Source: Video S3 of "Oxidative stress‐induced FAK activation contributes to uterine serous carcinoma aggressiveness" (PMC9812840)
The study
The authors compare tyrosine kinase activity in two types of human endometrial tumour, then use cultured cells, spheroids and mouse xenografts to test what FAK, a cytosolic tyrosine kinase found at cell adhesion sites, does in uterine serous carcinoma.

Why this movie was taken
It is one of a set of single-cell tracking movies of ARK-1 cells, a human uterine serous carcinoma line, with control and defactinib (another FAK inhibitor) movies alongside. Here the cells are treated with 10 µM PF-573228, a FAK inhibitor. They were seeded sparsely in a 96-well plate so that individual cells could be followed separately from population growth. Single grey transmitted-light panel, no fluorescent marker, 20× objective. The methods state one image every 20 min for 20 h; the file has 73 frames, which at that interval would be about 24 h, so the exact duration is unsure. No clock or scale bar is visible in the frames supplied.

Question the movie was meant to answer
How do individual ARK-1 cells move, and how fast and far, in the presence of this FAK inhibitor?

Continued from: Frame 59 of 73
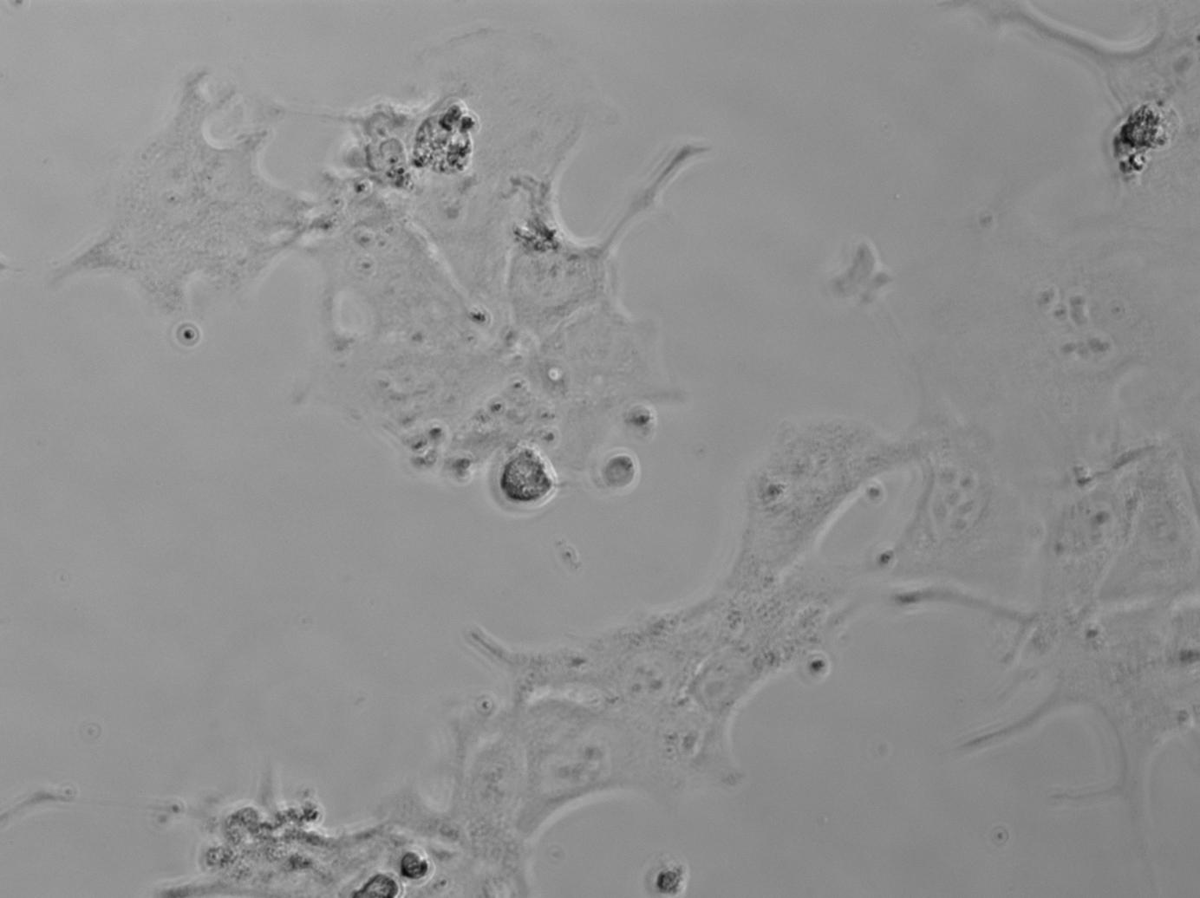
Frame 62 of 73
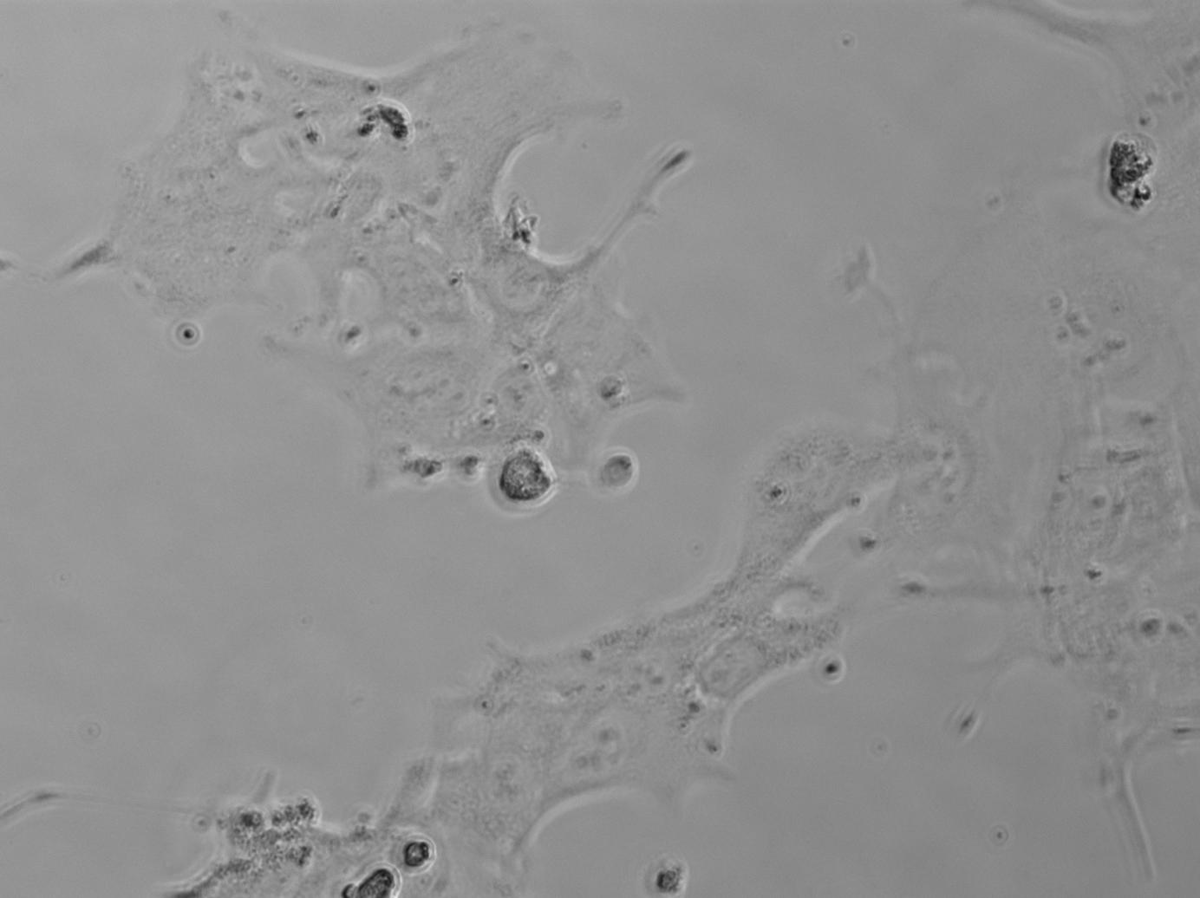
With FAK still inhibited, the cluster heals its gap quickly. The thick cell body that had gathered itself up by frame 59 is flat again by frame 60, and its lamella meets the upper-left granular cell behind a taut outer edge. The collapse was therefore reversible contraction, with adhesion rebuilt within one interval. Contractile load persists elsewhere: the margin beside the upper-centre strap bows deeper from frame 61 between the strap and a newly drawn-out arm, while the cluster's lower-left cell sends out pointed corners with a concave edge between them.

The vacuolated round cell is gone by frame 61 while dark clumps stay behind. It probably floated off, as its sudden arrival suggested, though lysis is possible.

At lower right, one branched arm thins to a faint line by frame 62, but its dark tip is still joined to the cell. The isolated cell's neighbour thickens its thread to the star-shaped tip from frame 60, so it is regaining that old anchorage. The slit between the bottom-edge cell and the fan-shaped pair closes, but a small oval gap opens within the pair. The joined pair's lower cell stays round.

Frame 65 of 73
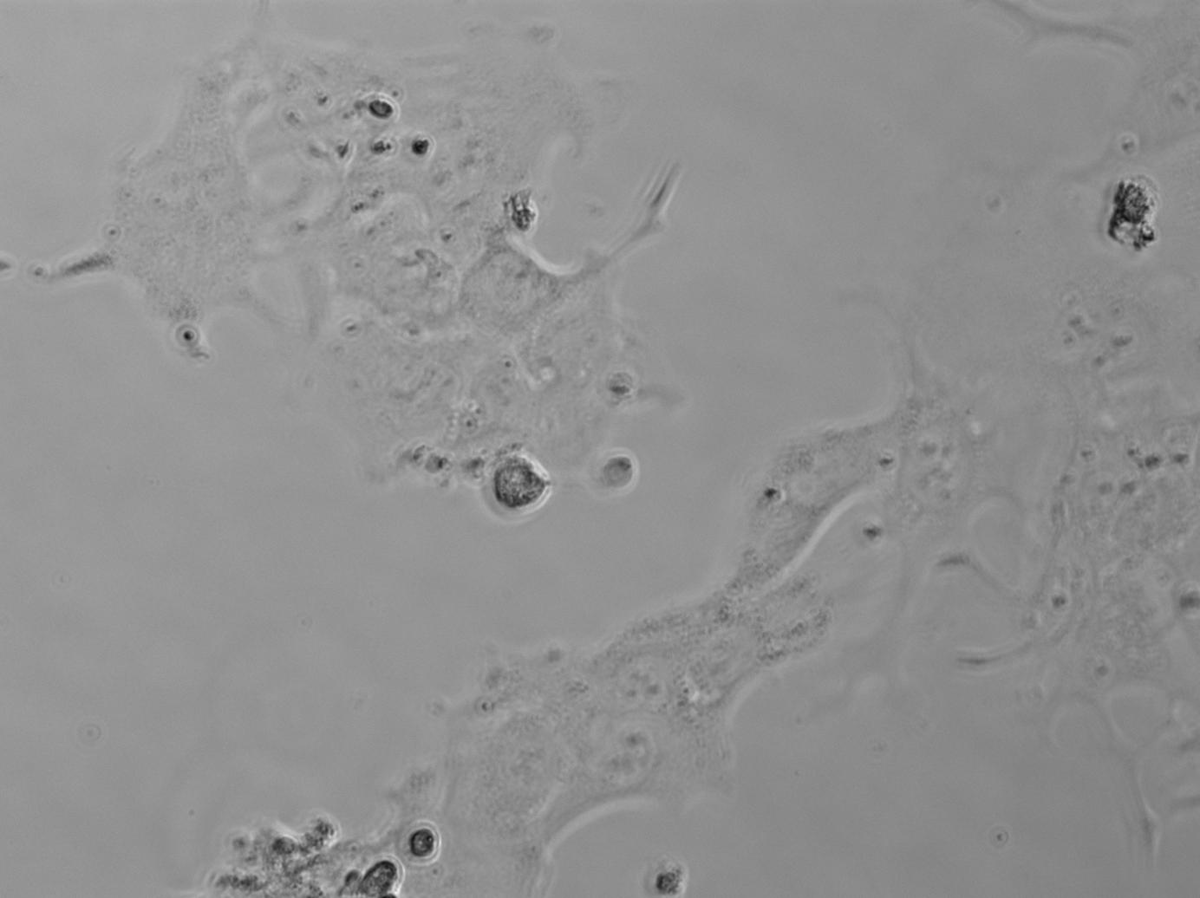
Adhesions release in several places over this interval, despite continued FAK inhibition. The long strand reaching left from the lower-left dark granular mass is only a small remnant by frame 63 and gone by frame 64, while the mass gathers closer; tension probably pulled the tip free or snapped the strand. The star-tipped process above the isolated cell's neighbour is also gone by frame 63, without an obvious fragment, leaving a concave, pointed margin, but the nucleus barely moves. At the lower right, the thinned arm's tip shifts inward by frame 63 and belongs to a short curved arm by frame 64, and a second arm's tip slips inward too.

In the cluster, pale gaps reopen beside the upper-left granular cell, but the oval gap within the fan-shaped pair closes by frame 63. The upper-centre strap's tip splays yet holds. The dark clumps separate into haloed bodies over the cluster; whether they are engulfed is unclear. The joined pair's lower cell stays round.

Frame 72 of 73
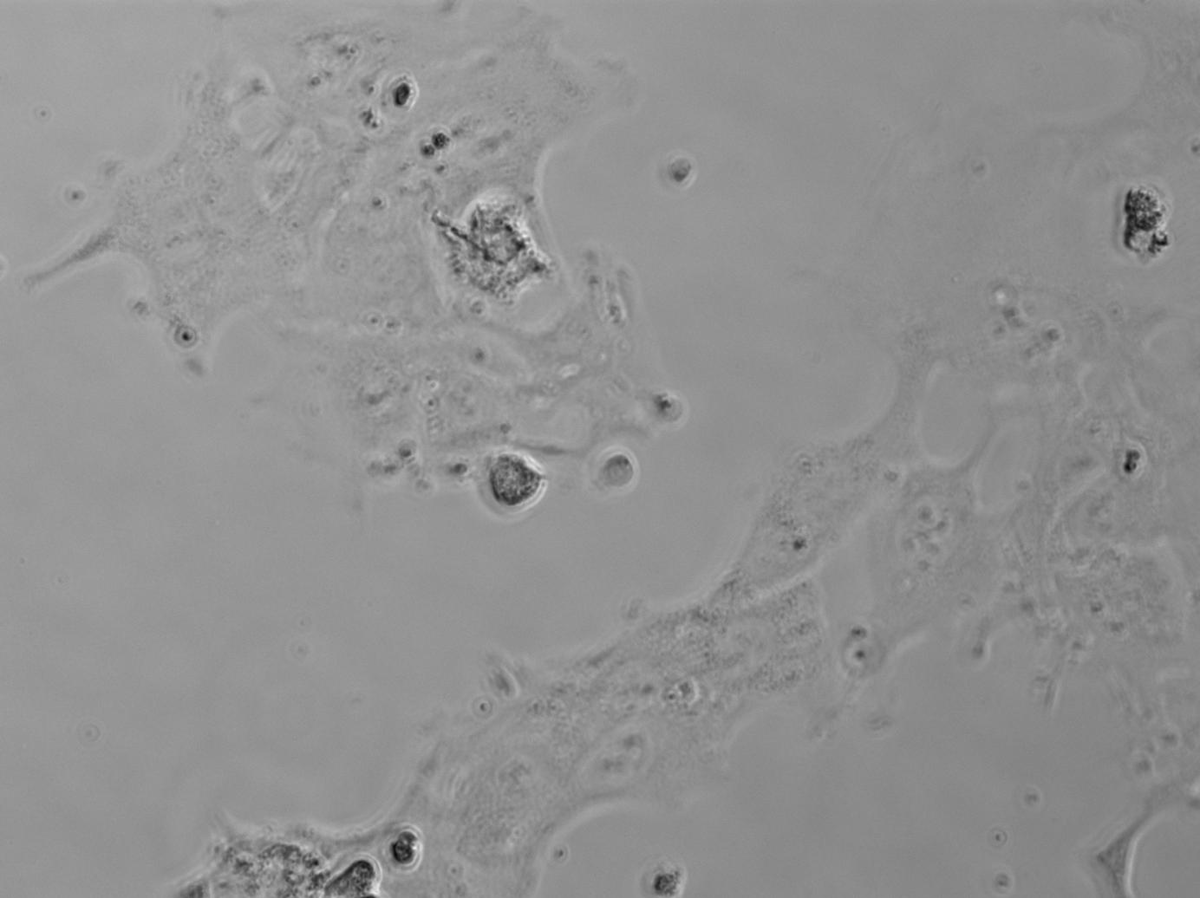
With FAK inhibited, the upper-centre cell finally lets go of its most persistent anchorage. Its strap thins through frame 67, is a fine thread with a dark tip by frame 69, then within one interval shortens to a dark-tipped stub in frame 70 and is absorbed by frame 71. Release was late but complete, with no obvious fragment left. The cell stays flat until frame 71, then collapses within one interval into a ragged, blebbing knot inside a pale cleared zone, probably through a surge of cortical contraction. The cluster's lower-left cell recovered from a similar collapse, so death cannot be inferred.

The isolated cell's neighbour moves its nucleus about one nuclear length toward the fan-shaped pair. An oval gap encloses between these cells by frame 68, enlarges, then fills with lamella by frame 72, while another opens behind it. The lower-right granular cell draws in its long arms, and another cell pushes in from the lower-right edge from frame 67.

At lower left, a taut margin now joins the vesicle-laden mass to the bottom-edge cell, so living cytoplasm probably underlies some of that debris. The joined pair's lower cell stays round.

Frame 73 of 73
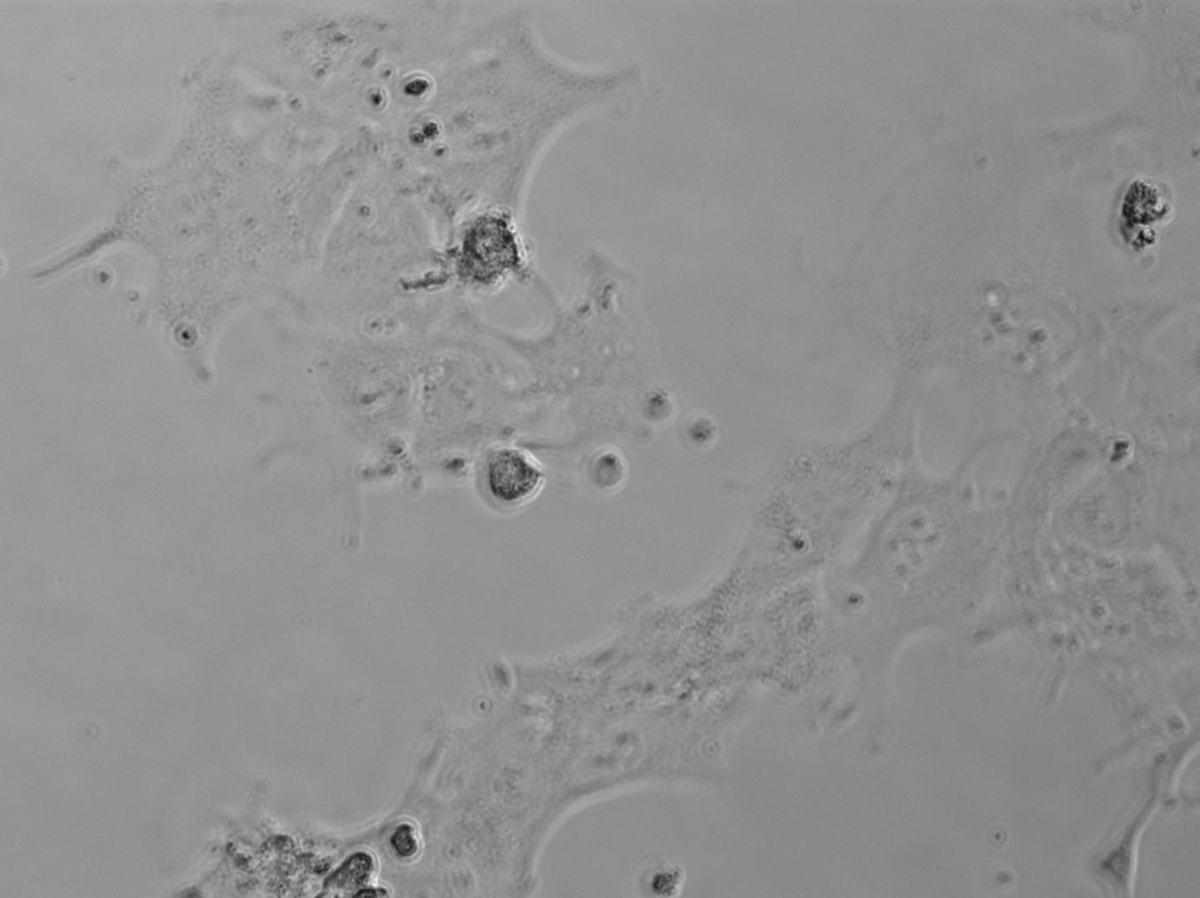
With FAK still inhibited, the upper-centre cell goes on contracting after its collapse. Its ragged knot tightens into a smaller, dense, granular body with one beaded process reaching across the cluster, probably a retracted margin or an adhesion remnant. The cluster's lower-left cell had respread within one interval; this one has not, so early apoptosis and slower reversible contraction both remain possible as the movie ends. The neighbour above draws out a pointed outer arm between deepening concave margins, so actomyosin tension still pulls against firm adhesions.

Elsewhere lamella narrows or closes the gaps around the isolated cell's neighbour, though its nucleus barely moves. The cell that came in at the lower-right edge, not the granular one beside it, narrows into a thin, branched spindle. The joined pair's lower cell ends round, its fate unresolved.

Overall, these inhibited cells still attach, spread, contract and sometimes carry their nuclei forward, but much of this activity is reshaping in place. Whether FAK inhibition reduced speed or distance needs the control tracks.

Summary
These ARK-1 cells crawl by extending lamellae, anchoring them to the plastic, contracting and releasing their rears. No molecule is labelled, so actin, integrin and myosin roles are inferred. Times assume 20-min intervals.

Early on (0–3 h, frames 1–11), compact cells flatten, lamellae spread and a cell crawls in at lower left, while tension draws out long processes. By about 5–8 h (frames 17–25), one cluster cell has carried its nucleus forward and a new cell enters from the right edge, but the compact upper-centre, skirted and paired cells stay put. Around 12 h (frames 35–38), the upper-centre cell flattens and the joined pair's members diverge. From about 13–20 h (frames 40–60), several cells collapse and respread within an hour or so, and gaps between neighbours open and refill. Late on, the upper-centre cell loses its strap and then collapses (frames 67–73). By 24 h, formerly separate cells form connected groups. The pair's lower cell remains round, its fate unresolved.

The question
The movie answers this partly. It shows how the cells move: with PF-573228 present they still protrude, attach and sometimes translocate, in short, unequal bouts, often while a rear process stays anchored. One nucleus advances about two and a half nuclear lengths in roughly two hours (frames 11–17), and another about three in 100 min (frames 25–30). Others hardly move for hours (frames 1–33). Much activity is reshaping rather than travel.

Absolute speed and distance cannot be given without a scale bar and tracks, and cells cross the field's edges. Growing contacts also make later movement less independent. Nothing here shows that the inhibitor slowed them; that needs tracks of the control movies. One difference is plain without tracks: untreated cells in the companion movies round up and split into two daughters within about an hour, in several cells, whereas I see no completed division here. Growth arrest would fit, as PF-573228 causes in glioblastoma cells [PMC7281094], but few cells are in view.

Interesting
First, some anchorages outlast body movement: the upper-centre strap persists from about frame 44 to 69, and another process stretches to a barely visible thread by frame 52, thickens again and is gone only by frame 63. Slow adhesion turnover is possible, but an untreated cell also keeps a rear attachment for about 160 min before it releases, so I am confident of the persistence and doubtful of the drug's role. Paxillin-GFP lifetimes in control, inhibited and washed-out cells would test it.

Second, abrupt collapse is often reversible: the cluster's lower-left cell blebs and respreads (frames 53–55), and the lower-right cell recovers by frame 44 as a single sheet, without daughters. Bursts of cortical contraction are likely, but the upper-centre cell's last collapse may be death. Myosin and caspase reporters, with ROCK inhibition, would separate these.

Third, sparse cells assemble into connected groups whose gaps close repeatedly (frames 25–36, 59–73). The contact is fairly clear; true junctions are not. Cadherin imaging or blocking, at several seeding densities, would show whether adhesion to neighbours holds cells back.

